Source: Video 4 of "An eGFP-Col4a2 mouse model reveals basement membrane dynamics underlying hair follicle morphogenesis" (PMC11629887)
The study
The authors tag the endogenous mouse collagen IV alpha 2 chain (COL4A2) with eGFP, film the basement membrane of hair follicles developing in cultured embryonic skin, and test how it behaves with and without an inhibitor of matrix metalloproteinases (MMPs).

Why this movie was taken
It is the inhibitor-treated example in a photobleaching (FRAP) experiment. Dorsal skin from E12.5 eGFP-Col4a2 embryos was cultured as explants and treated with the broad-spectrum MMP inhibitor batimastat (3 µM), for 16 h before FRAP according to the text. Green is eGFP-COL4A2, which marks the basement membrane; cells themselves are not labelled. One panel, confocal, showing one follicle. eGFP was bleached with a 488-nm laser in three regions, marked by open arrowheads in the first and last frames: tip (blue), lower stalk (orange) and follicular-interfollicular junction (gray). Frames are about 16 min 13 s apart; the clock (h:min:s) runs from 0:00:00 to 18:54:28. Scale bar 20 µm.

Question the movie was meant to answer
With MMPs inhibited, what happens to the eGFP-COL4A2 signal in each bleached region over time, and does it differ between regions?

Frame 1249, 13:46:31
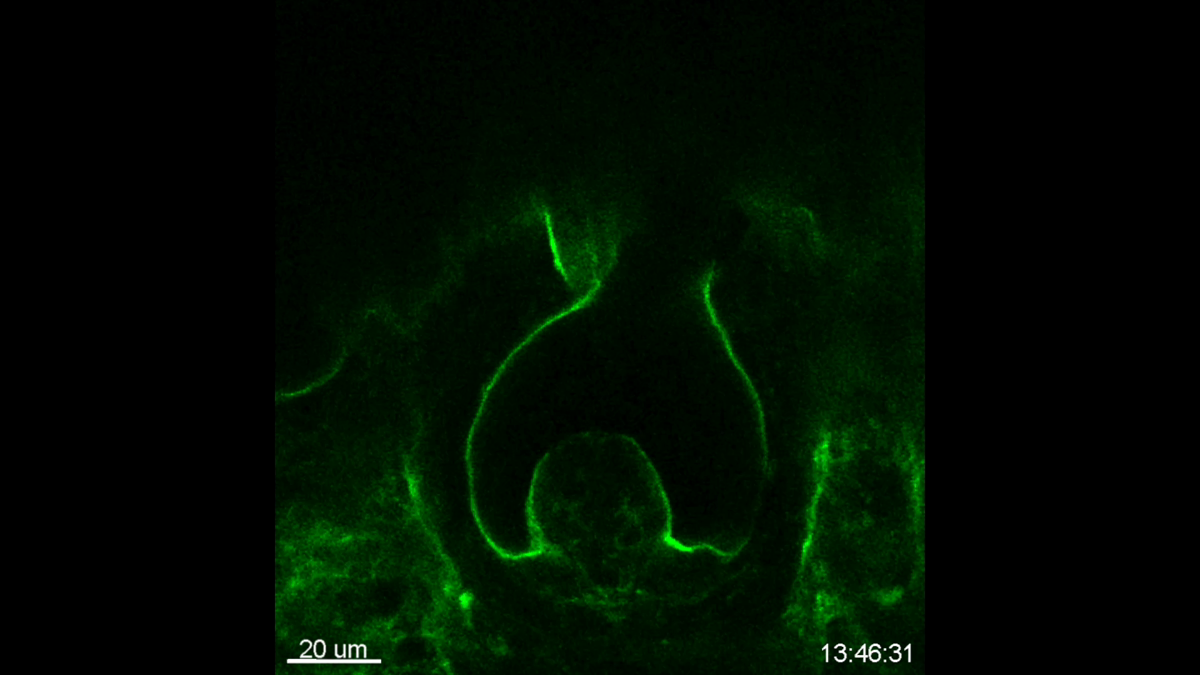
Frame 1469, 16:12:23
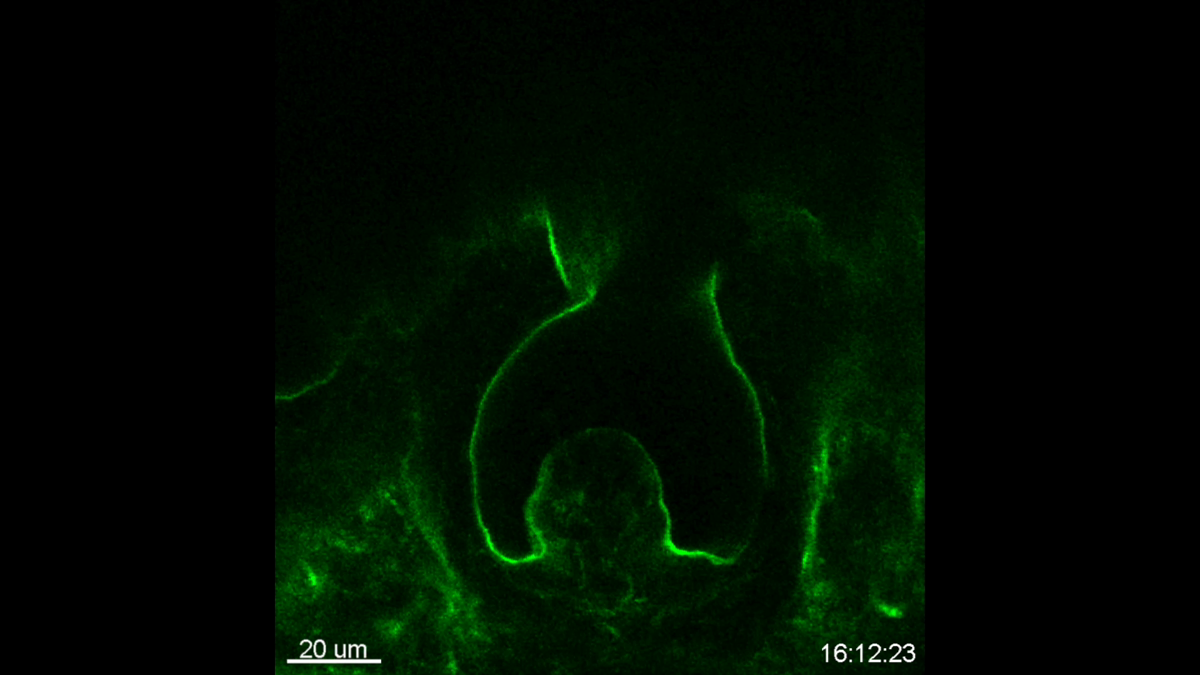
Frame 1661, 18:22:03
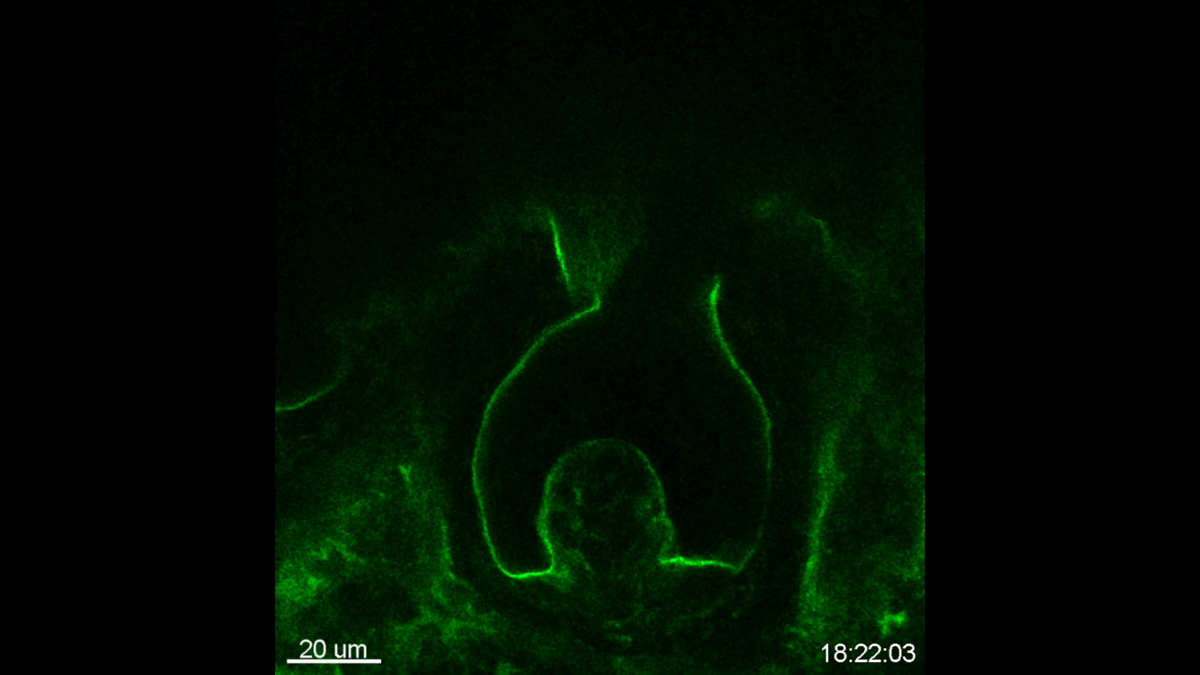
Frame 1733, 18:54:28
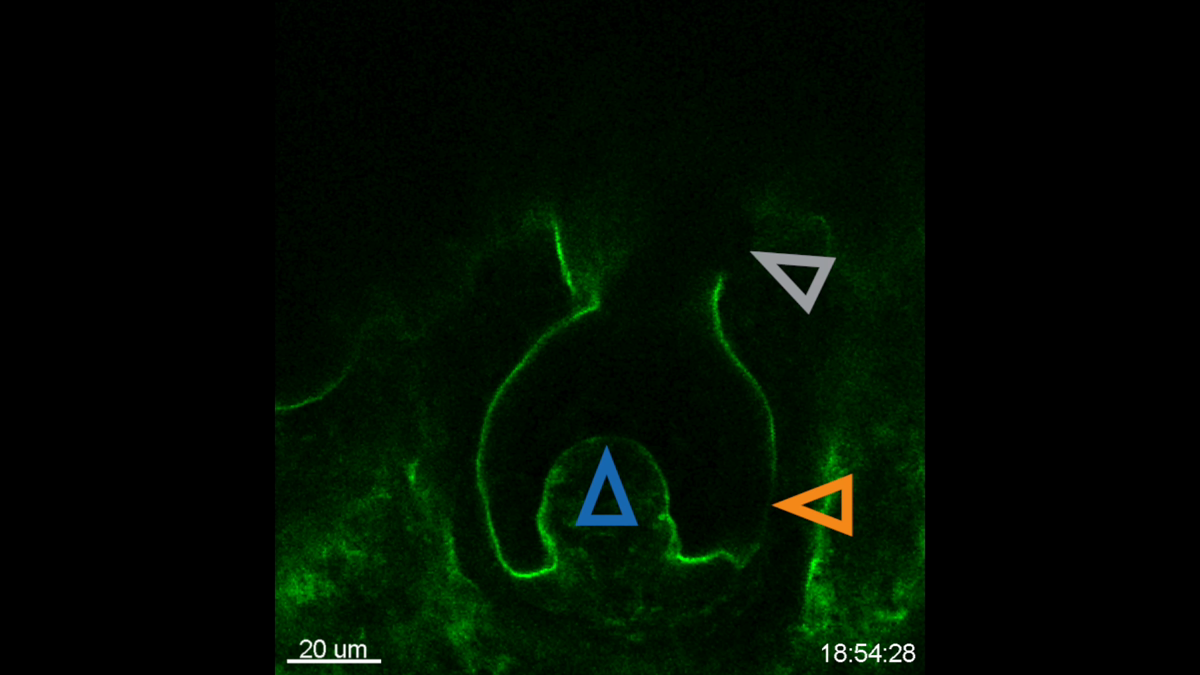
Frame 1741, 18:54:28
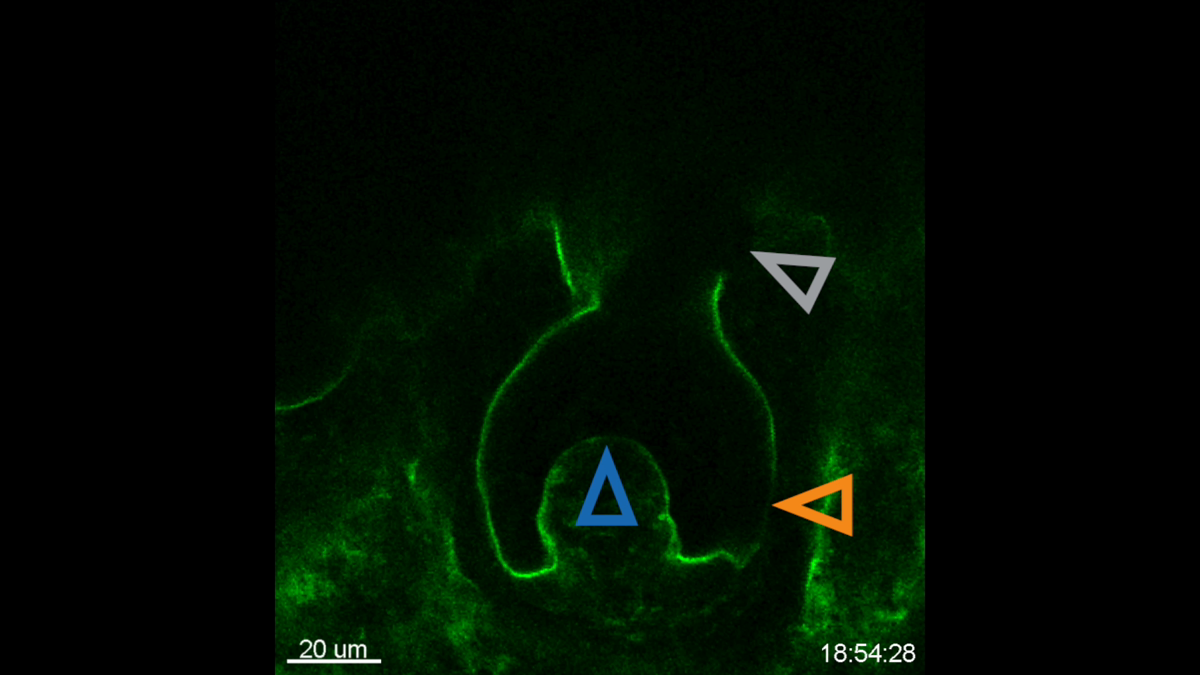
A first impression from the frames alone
A pericellular-looking COL4A2 mesh emerges inside the papilla as the tip begins to recover. Seen: the dome interior is nearly dark apart from fine threads early on. From about 12:30-13:45 it fills with cell-sized outlines and bright patches that persist to the end, over the same period in which the apex arc brightens. Inference: papilla mesenchyme may be secreting or retaining collagen IV around its cells and could supply the tip from the dermal side. With MMPs inhibited, matrix that is normally cleared may also accumulate. The two signals could instead share a cause in focal drift.

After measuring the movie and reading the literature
Collagen mesh in one hair papilla gains contrast
In the single drug-treated follicle filmed, a fine collagen IV mesh inside the hair papilla is visible from the first hours and looks brighter and patchier later, but a shifting focal plane could explain much of this, and untreated follicles have such a mesh too.

The tests that would settle this finding cannot be run: the z-stacks are not released, there is no second treated movie, and no tag tells papilla collagen from epithelial collagen. Everything below about the drug-treated papilla rests on one follicle in one plane.

The hair papilla is a knot of mesenchymal cells under a dome of epithelium. The first reader saw a collagen IV mesh emerge inside it at 12:30-13:45 as the bleached apex recovered under batimastat.

The mesh is there, but it does not emerge then. Threads are visible by 1.4-3 h and partial cell outlines by 4-7 h, and the published pre-bleach panel already shows signal inside the dome. What changes is contrast: bright core pixels rise from 16 to 36 above epithelium, dim ones fall, and the mean moves little. A ridge score doubles, leaving its early range at about 7.6 h. The rise is not clean. The bright-pixel measure dips near 15 h and drops at the end, and both measures follow epithelial noise, while epithelial background triples.

Focus is a strong rival. The stalk membrane stays sharp, but both papilla flanks broaden and fade before partly returning, and the left dermis nearly doubles in step with the mesh (rho 0.89). I put a plane shift as the main cause at about 45%.

The mesh does not need the inhibitor. It appears in 2 of 4 other movies, both untreated: clearly in Video 2, and in Video 5 with possible colour bleed-through. Control panels of Fig. 4P show it. In Fig. S3C the treated tip plane is largely dark inside. Drug-induced build-up is unsupported.

That papilla cells could make the protein is supported by Fig. S6, not by the movie: papilla Col4a2 mRNA has the highest mean of five compartments, with no significant inhibitor effect at 16 h. Supply to the tip is untested. Mesh thresholds precede the arc's, but frame-to-frame changes are uncorrelated, smoothed changes favour the arc leading, and the zone beside the tip shows no sustained rise.

The nearest paper I opened, PMC8110968, describes a 'mesh BM' with COL4A1 in the adult papilla. What remains new is small: live images of such a mesh in embryonic skin, and rising contrast in one treated follicle with its cause unresolved. That this reflects remodelling less dependent on MMPs is possible, at about 10%.

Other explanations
These overlap, so the percentages do not sum to 100.

1. Plane shift or tilt is the main cause of the rise (about 45%). For: left dermis rises about 1.9-fold and tracks the mesh (rho 0.89; right dermis 0.72); both papilla flanks broaden (left 1.4 to 2.6 µm, right 1.3 to 2.6 and back to 1.5) and fade (138 to 41 and 163 to 39) before partly returning to 71 and 63; vessels change; tissue below the papilla rises from 10 to 28. Against: the stalk membrane stays at 1.3-1.6 µm until the last bin (1.5-1.8) and is unrelated to the mesh (rho -0.23); papilla width varies only between 108 and 120 px.

2. Recovery of papilla signal bleached with the tip (about 10% as main cause). For: the sub-apical zone is dim early. Against: that zone rises least, the core most.

3. Batimastat makes matrix accumulate (about 10%). For: plausible. Against: mesh occurs untreated and its contrast rose in untreated V2; Col4a2 mRNA showed no significant change; no matched comparison.

4. Papilla mesh supplies the tip (about 10%, untested). For: both rise late (rho 0.77 after 6 h); mesh thresholds (7.6-10.3 h) precede the arc (13.0 h); papilla mRNA. Against: shared time trend; frame-to-frame changes uncorrelated (rho 0.02, p = 0.87); smoothed changes peak (r about 0.56) with the arc leading by 2-3 frames; no sustained rise in the zone next to the tip.

5. Display gain change (<5%). The blank upper field stays at 4.2-6.2, though epithelial background rises locally.

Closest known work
Nearest, opened: PMC8110968 (keyword passages). Adult telogen mouse follicles have a 'mesh BM' inside the dermal papilla, joined to the interface membrane and containing perlecan, laminin alpha4/beta1/gamma1, nidogens and COL4A1; Col4a1 and Col4a2 are higher in fibroblasts than in basal epithelium. Same: collagen IV mesh among papilla cells, and a mesenchymal source. Differs: fixed adult tissue, no time course, no MMP inhibitor. What is left as new: live images of such a mesh in cultured embryonic skin, and its rising contrast in one treated follicle, cause unresolved.

PMC11629887 (source, opened): papilla Col4a2 mRNA in Fig. S6; mesh visible but uncommented in Fig. 4.

PMC12772501 (not opened, abstract only): collagen IV between Drosophila fat-body cells; different tissue.

Seven searches in total; those aimed at mesenchymal collagen IV, papilla Col4a1/2 and MMP-inhibitor accumulation gave no closer match.

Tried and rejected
- Band-pass texture with a linear noise model: negative intercept (-5.0) zeroed even threads visible by eye; its zeros were not used.
- Interior means without background subtraction: local epithelial background rose from about 3 to 8.5.
- First crop of Video 2 missed the papilla; redone.
- Video 5 green: correlates 0.38-0.55 with membrane red, so bleed-through is not excluded.
- Apex line width: too noisy to judge focus.
- Lag correlation: smoothed, short series; supports no order firmly.
- Close crop of Fig. 4B cut off the papilla below the apex; the wider crop was used.
- All 40 tool calls are spent, so the motion-corrected papilla trace in Video 2 could not be added.

